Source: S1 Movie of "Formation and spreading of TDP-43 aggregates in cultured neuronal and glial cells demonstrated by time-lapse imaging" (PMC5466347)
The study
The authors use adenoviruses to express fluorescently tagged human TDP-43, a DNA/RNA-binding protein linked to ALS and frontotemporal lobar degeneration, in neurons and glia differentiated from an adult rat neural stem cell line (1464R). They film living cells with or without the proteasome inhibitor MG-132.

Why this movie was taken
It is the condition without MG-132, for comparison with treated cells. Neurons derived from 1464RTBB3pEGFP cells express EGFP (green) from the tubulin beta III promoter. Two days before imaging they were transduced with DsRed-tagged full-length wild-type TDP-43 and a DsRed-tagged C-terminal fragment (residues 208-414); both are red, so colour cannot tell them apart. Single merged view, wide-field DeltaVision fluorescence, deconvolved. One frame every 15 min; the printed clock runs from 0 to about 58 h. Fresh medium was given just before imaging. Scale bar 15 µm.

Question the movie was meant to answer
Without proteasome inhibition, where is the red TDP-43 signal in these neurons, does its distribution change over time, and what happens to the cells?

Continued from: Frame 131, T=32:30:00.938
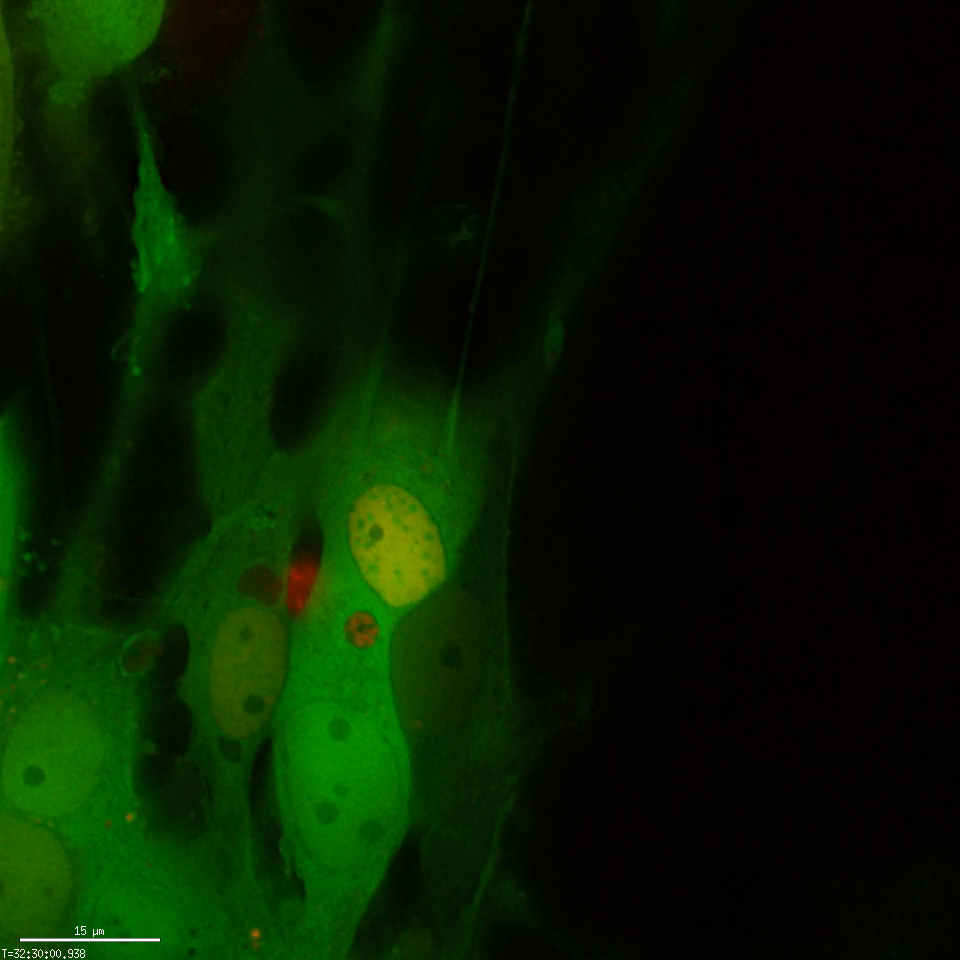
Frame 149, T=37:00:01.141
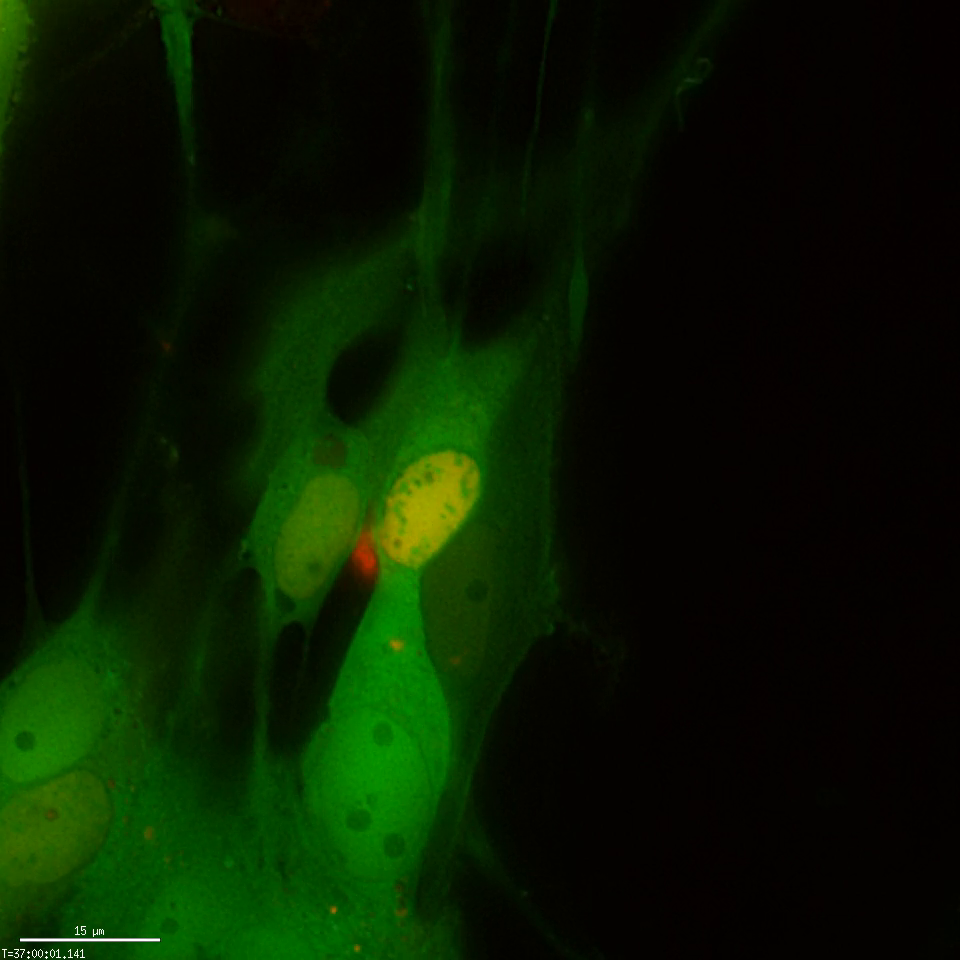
The strongly EGFP-positive neuron is probably compacting a piece of engulfed debris. The speckled DsRed body in its cytoplasm contracts from nearly 4 µm at 32:30 to about 2.6 µm by 33:15, becoming a bright, ring-like particle, then shrinks slowly to about 2 µm by 36:15. Its DsRed becomes more intense as it shrinks, so it is losing volume faster than cargo, as a maturing phagosome or autolysosome would. It then vanishes within one frame and is faintly back by 37:00, so this last dimming is probably movement out of focus rather than digestion. Steady shrinkage argues against a growing TDP-43 inclusion.

The larger DsRed mass persists, lying in the EGFP-free gap between two neurons. It is probably extracellular remnant, or held by an unlabelled cell, and is carried along as the group shifts.

The central nucleus tilts over and keeps accumulating DsRed, which has more than doubled since 22 h while its EGFP has barely risen. Its TDP-43-poor gaps coarsen, gathering mainly toward the edge and upper end. EGFP still fills them, so they are not vacuoles; crowding as TDP-43 builds up may be separating it from other nuclear material. The strongly EGFP-positive neuron narrows to a neck beneath this nucleus, and no cell visibly dies.

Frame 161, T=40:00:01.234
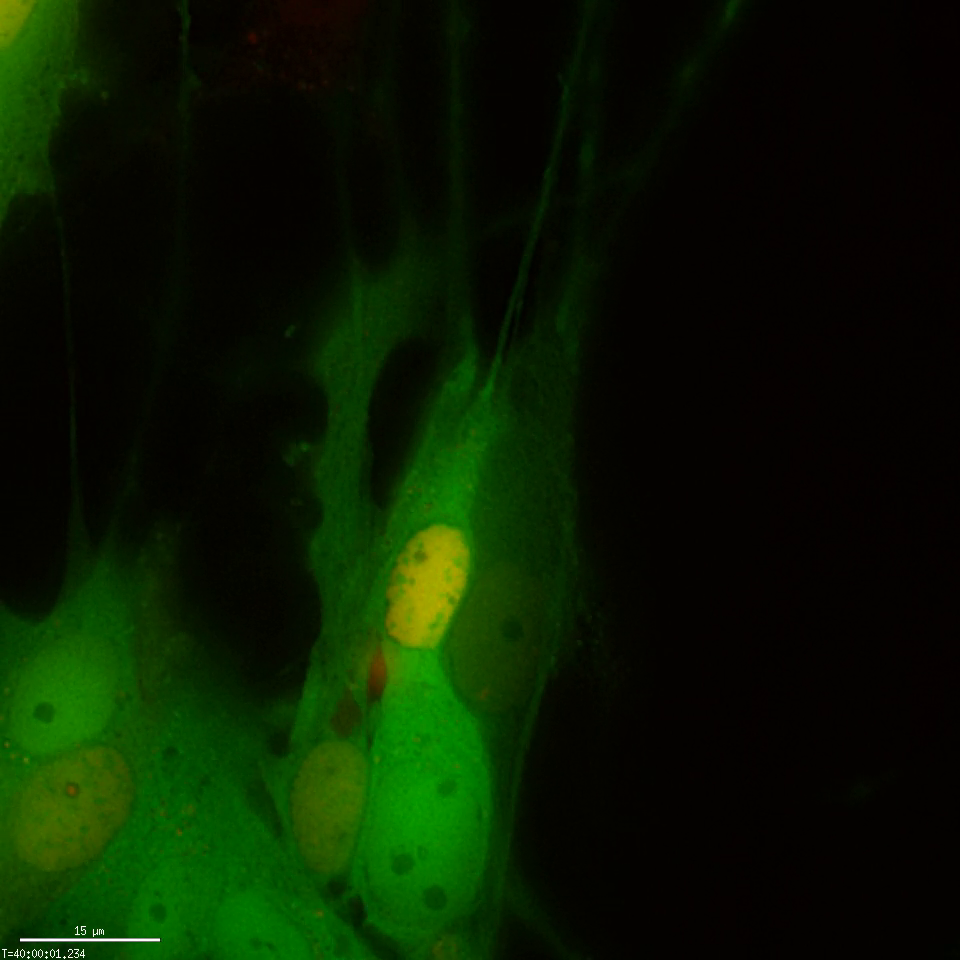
The neurons are still migrating past one another with TDP-43 held in their nuclei. The weakly labelled neuron, whose nucleus now carries moderate DsRed, slides back along the group, its nucleus travelling nearly 30 µm in three hours, mostly after 38:00, until it lies against the strongly EGFP-positive neuron and closes much of the gap between them. Its faintly DsRed-positive round body trails the nucleus throughout, which supports an internal vacuole or engulfed body.

The larger DsRed mass blurs against the central nucleus, then narrows into a thin wedge in the closing cleft by 39:30 to 40:00, so it is probably deformable remnant being squeezed between cells.

A bright DsRed particle is again clear in the strongly EGFP-positive neuron at 37:15 to 37:30, fades, and shows again around 39:00 and 39:30. If it is the same compacted body, focus and transport explain its coming and going, and its digestion is not shown.

The central nucleus slims as its cell body tapers, yet it keeps its DsRed and gaps without visible leakage. Its DsRed is now close to saturation, so any further rise would be underestimated. No cell visibly dies.

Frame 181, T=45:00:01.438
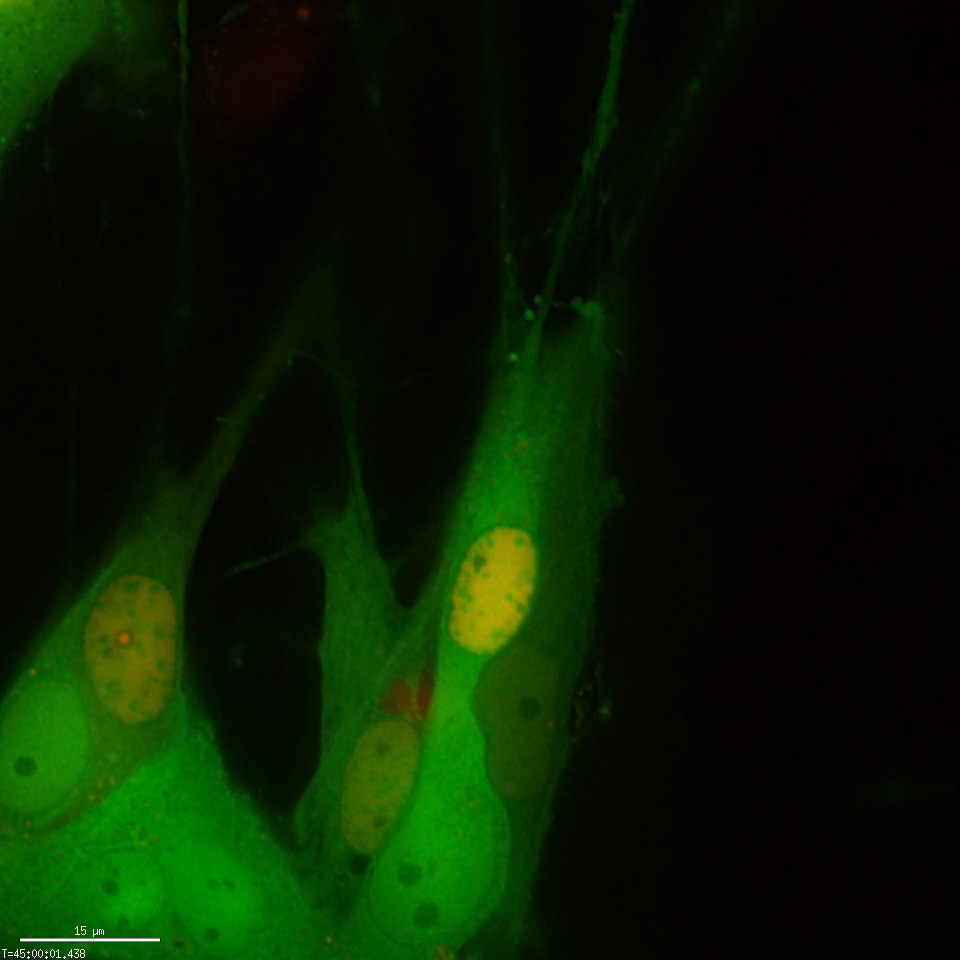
A DsRed-positive neuron at the edge of the lower group migrates in a burst, carrying its nuclear TDP-43 with it. Its nucleus barely moves until about 41:45, travels roughly 18 µm past its neighbour by 43:00, then stalls as a tapered process narrows ahead. This fits saltatory neuronal migration, in which cytoskeletal motors move the nucleus into a leading process.

That nucleus keeps one DsRed focus, a little under 1 µm wide, surrounded by a DsRed-poor ring throughout. It may be a TDP-43-rich nuclear body, perhaps nucleolus-associated, or a small inclusion. It nearly doubles in brightness without obvious enlargement, and focus could contribute. The surrounding nucleoplasm gains DsRed more modestly and more TDP-43-poor gaps appear, while small puncta remain in the cytoplasm behind the nucleus.

The central nucleus retains DsRed as its gaps become rounder. The wedge-shaped remnant fades around 41:45 to 42:30, then reappears beside the weakly labelled neuron's round body, so it was probably out of focus rather than cleared. EGFP-positive beads at the group's leading tips by 45:00 suggest local process retraction; no cell visibly dies.

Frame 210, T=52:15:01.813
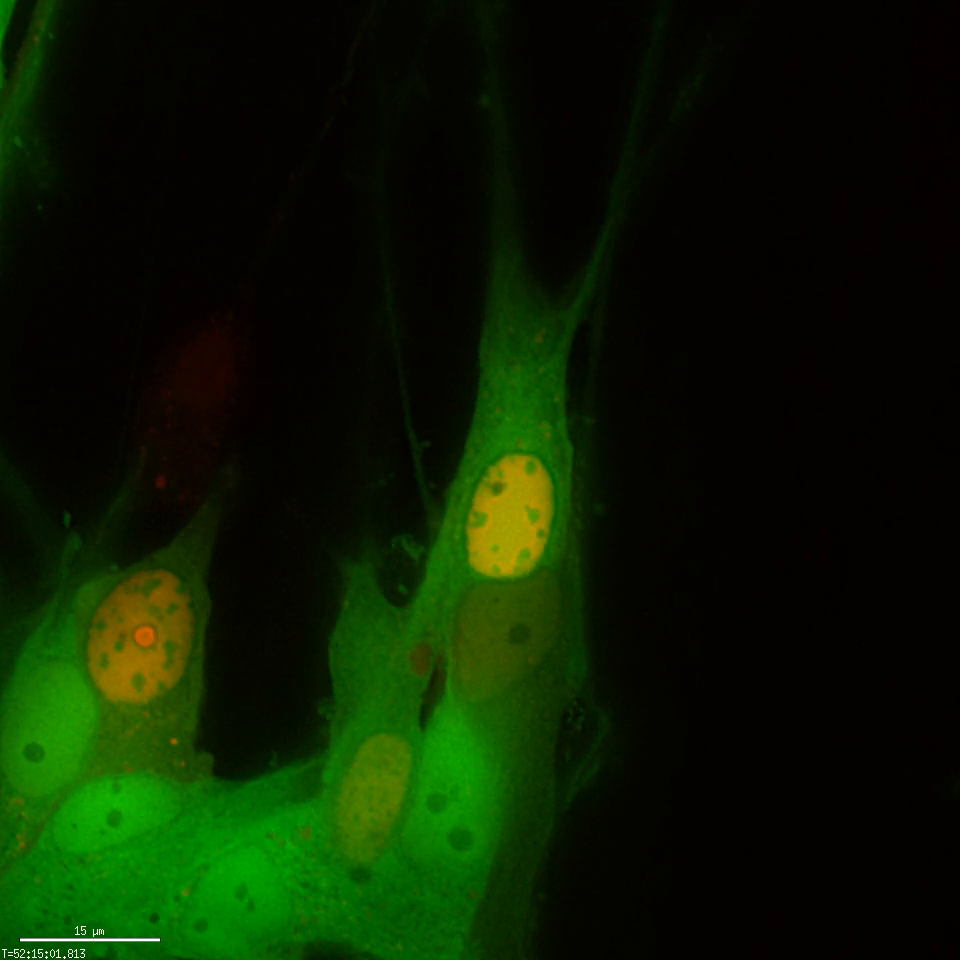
The DsRed focus inside the lower group's migrating neuron is growing, probably into an intranuclear TDP-43 body or inclusion, although the proteasome is working. It roughly doubles in width, from about 0.9 µm to nearly 2 µm, still ringed by a DsRed-poor zone. The surrounding nucleoplasm becomes more than half again as rich in DsRed while its TDP-43-poor gaps coarsen, so continued accumulation driving condensation is plausible; exchange with the nucleoplasm is untested. The focus is close to saturation, so its apparent bright rim may not be real. The neuron withdraws its leading process by 47:30 but remains alive. A vacuole behind its nucleus at 46:15 is gone by 46:45.

The central nucleus shows similar gap coarsening without a comparable focus, so nuclear enrichment alone does not produce one. The weakly labelled neuron's nucleus, richer in DsRed than at first, is now mottled with small gaps too, so the change is not confined to the heaviest-loaded cells.

That nucleus slips backward after 51:00 and leaves the DsRed-positive body behind, so the two are not tightly coupled. A blurred, DsRed-positive cell with almost no EGFP approaches the lower group. It may be non-neuronal or a neuron with a silent reporter.

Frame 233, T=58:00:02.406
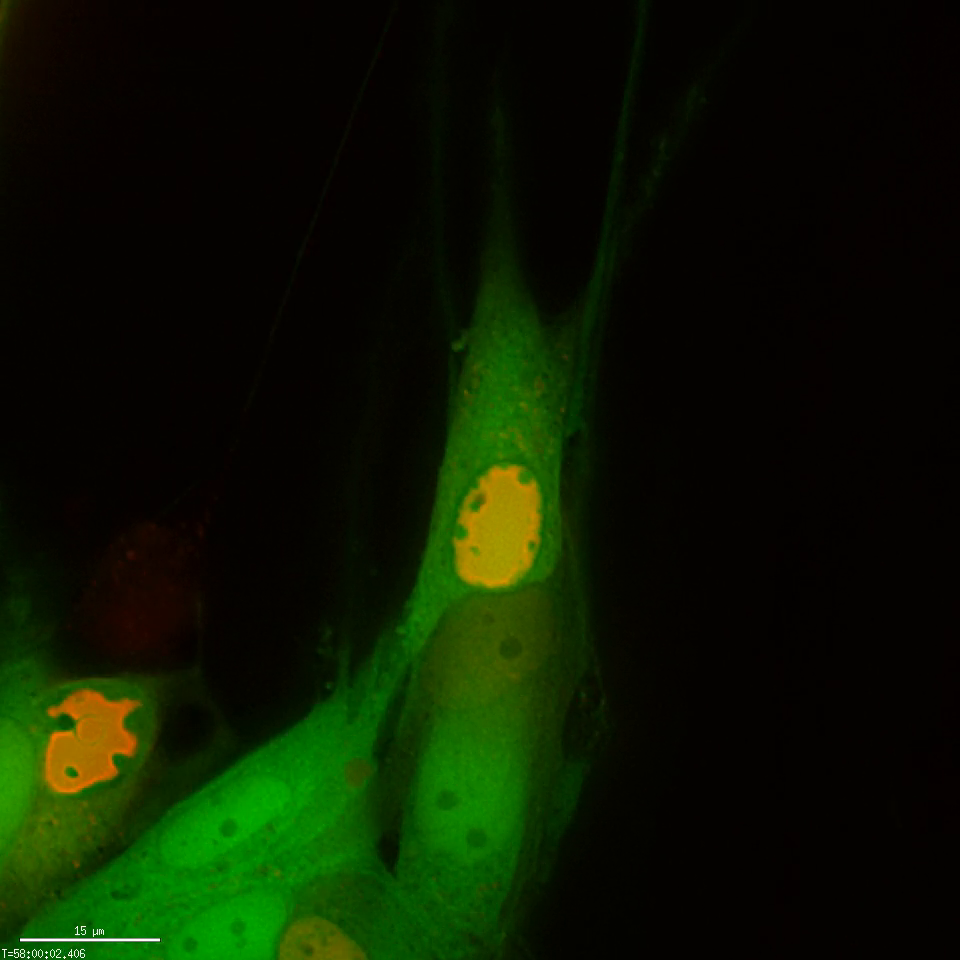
The lower group's DsRed-rich neuron abruptly reorganizes its nuclear TDP-43. Its focus first widens gradually to about 2.5 µm by about 57:15 as the whole nucleus grows richer in DsRed; both approach saturation, so the fading contrast between them and the bright rims need not be real. The nucleus is still oval with scattered gaps at 57:45. By 58:00, within one 15-minute step, the DsRed has drawn into one jagged mass about 30% smaller in area, with the focus still faintly outlined inside. EGFP fills an oval zone around the mass, probably the rest of the nucleus, so TDP-43 seems to have condensed away from the nuclear periphery without flooding the cytoplasm.

Phase separation or aggregation fits, but this is probably also an early step of death: the heavily loaded neuron formed the same kind of jagged mass at 26:15, one frame before it collapsed. A dark vacuole or enclosed space now lies alongside. The EGFP-poor cell touches this neuron from about 54:30 and indents it from about 56:00, though a causal role is unproven. The movie ends before its fate is clear.

The central nucleus shows a milder version, its gaps shifting to the edge and scalloping the DsRed, while its cell stays intact. Even with working proteasomes, nuclear retention therefore does not keep TDP-43 evenly dispersed.

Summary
These neurons import tagged TDP-43 into the nucleus and mostly keep it there while they migrate and squeeze past one another. At 0 h, DsRed-TDP-43 fills a few nuclei except their nucleoli, while one neuron carries it in cytoplasm and nucleus alike. Load differs widely between cells, probably through differing viral dose and expression, and it builds: the central nucleus gains about 70% by 6:45, holds level until about 22 h, then more than doubles by 38 h.

As load rises, nuclear TDP-43 becomes less uniform. In the most heavily loaded nucleus, TDP-43-poor gaps move to the edge from about 23 h, the DsRed becomes one jagged mass at 26:15, and the cell collapses from 26:30 and has broken up by 29:30. Its neighbours survive beside DsRed-positive bodies, some probably engulfed debris; another neuron rounds up and vacuolates, then leaves the field by 32:30, fate unknown. In the central neuron, gaps increase from about 23 h, coarsen after 32:30 and scallop the nuclear edge by 58 h. In a lower neuron, a focus about 0.9 µm wide at 45 h reaches about 2.5 µm by 57:15; between 57:45 and 58:00 the DsRed draws into one jagged mass. Nuclei with little DsRed stay smooth.

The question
The movie answers this partly. Without MG-132, DsRed-TDP-43 is mainly nuclear and excluded from nucleoli (0, 18, 40 h), with diffuse cytoplasmic signal or puncta in some neurons (0, 18 h). No cytoplasmic puncta visibly grow into a large inclusion. The distribution does change, but inside nuclei: TDP-43 accumulates and condenses (23:00 to 26:15, 29:30 to 58 h). Most neurons that can be followed stay alive and motile; one heavily loaded neuron dies (26:30 to 29:30). In the study's companion movie with MG-132, by contrast, DsRed clumps in the cytoplasm within about 5 to 7 h and forms large masses by 15 h, as proteasome inhibition makes TDP-43 accumulate in the cytoplasm of primary neurons [PMC3146516]. That is one field each, so the size of the effect is not established. The shared tag cannot separate full-length protein from fragment, and several cells leave the field.

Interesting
1. *TDP-43 demixes inside nuclei before collapse.* EGFP fills the gaps, so they are not vacuoles; TDP-43 may be phase-separating or aggregating as it accumulates. The dying neuron passed through hours of gap coarsening and then a jagged mass, and the 58 h neuron ends at that stage. I am confident of the rearrangement but not its cause; the jagged mass could itself be early death, and saturated DsRed makes the bright rims unreliable. Photobleaching recovery, DNA and death dyes, longer filming at lower exposure and DsRed-only controls would test this.

2. *Load may set vulnerability.* The neuron that dies had the most DsRed-rich nucleus, and the late condensation also occurs in a DsRed-rich one. Overexpressed TDP-43 causes apoptosis in neural progenitors and immature neurons [PMC5970242]. With one death here, confidence is low. Tracking many neurons from single-construct cultures, relating DsRed intensity to survival and using caspase reporters and virus controls, would test it.

3. *Neighbours may take up TDP-43 from dead cells.* DsRed bodies appear beside and apparently inside neighbours after the death (29:30 to 37:00); one compacts from over 4 to about 2 µm, brightening as it shrinks. Uptake could clear or spread the protein. Confidence is low to moderate, since focus and the cells' own autophagy could contribute. Mixing DsRed-expressing with unexpressing, differently labelled neurons and adding lysosome markers and 3D imaging would show whether transfer occurs.

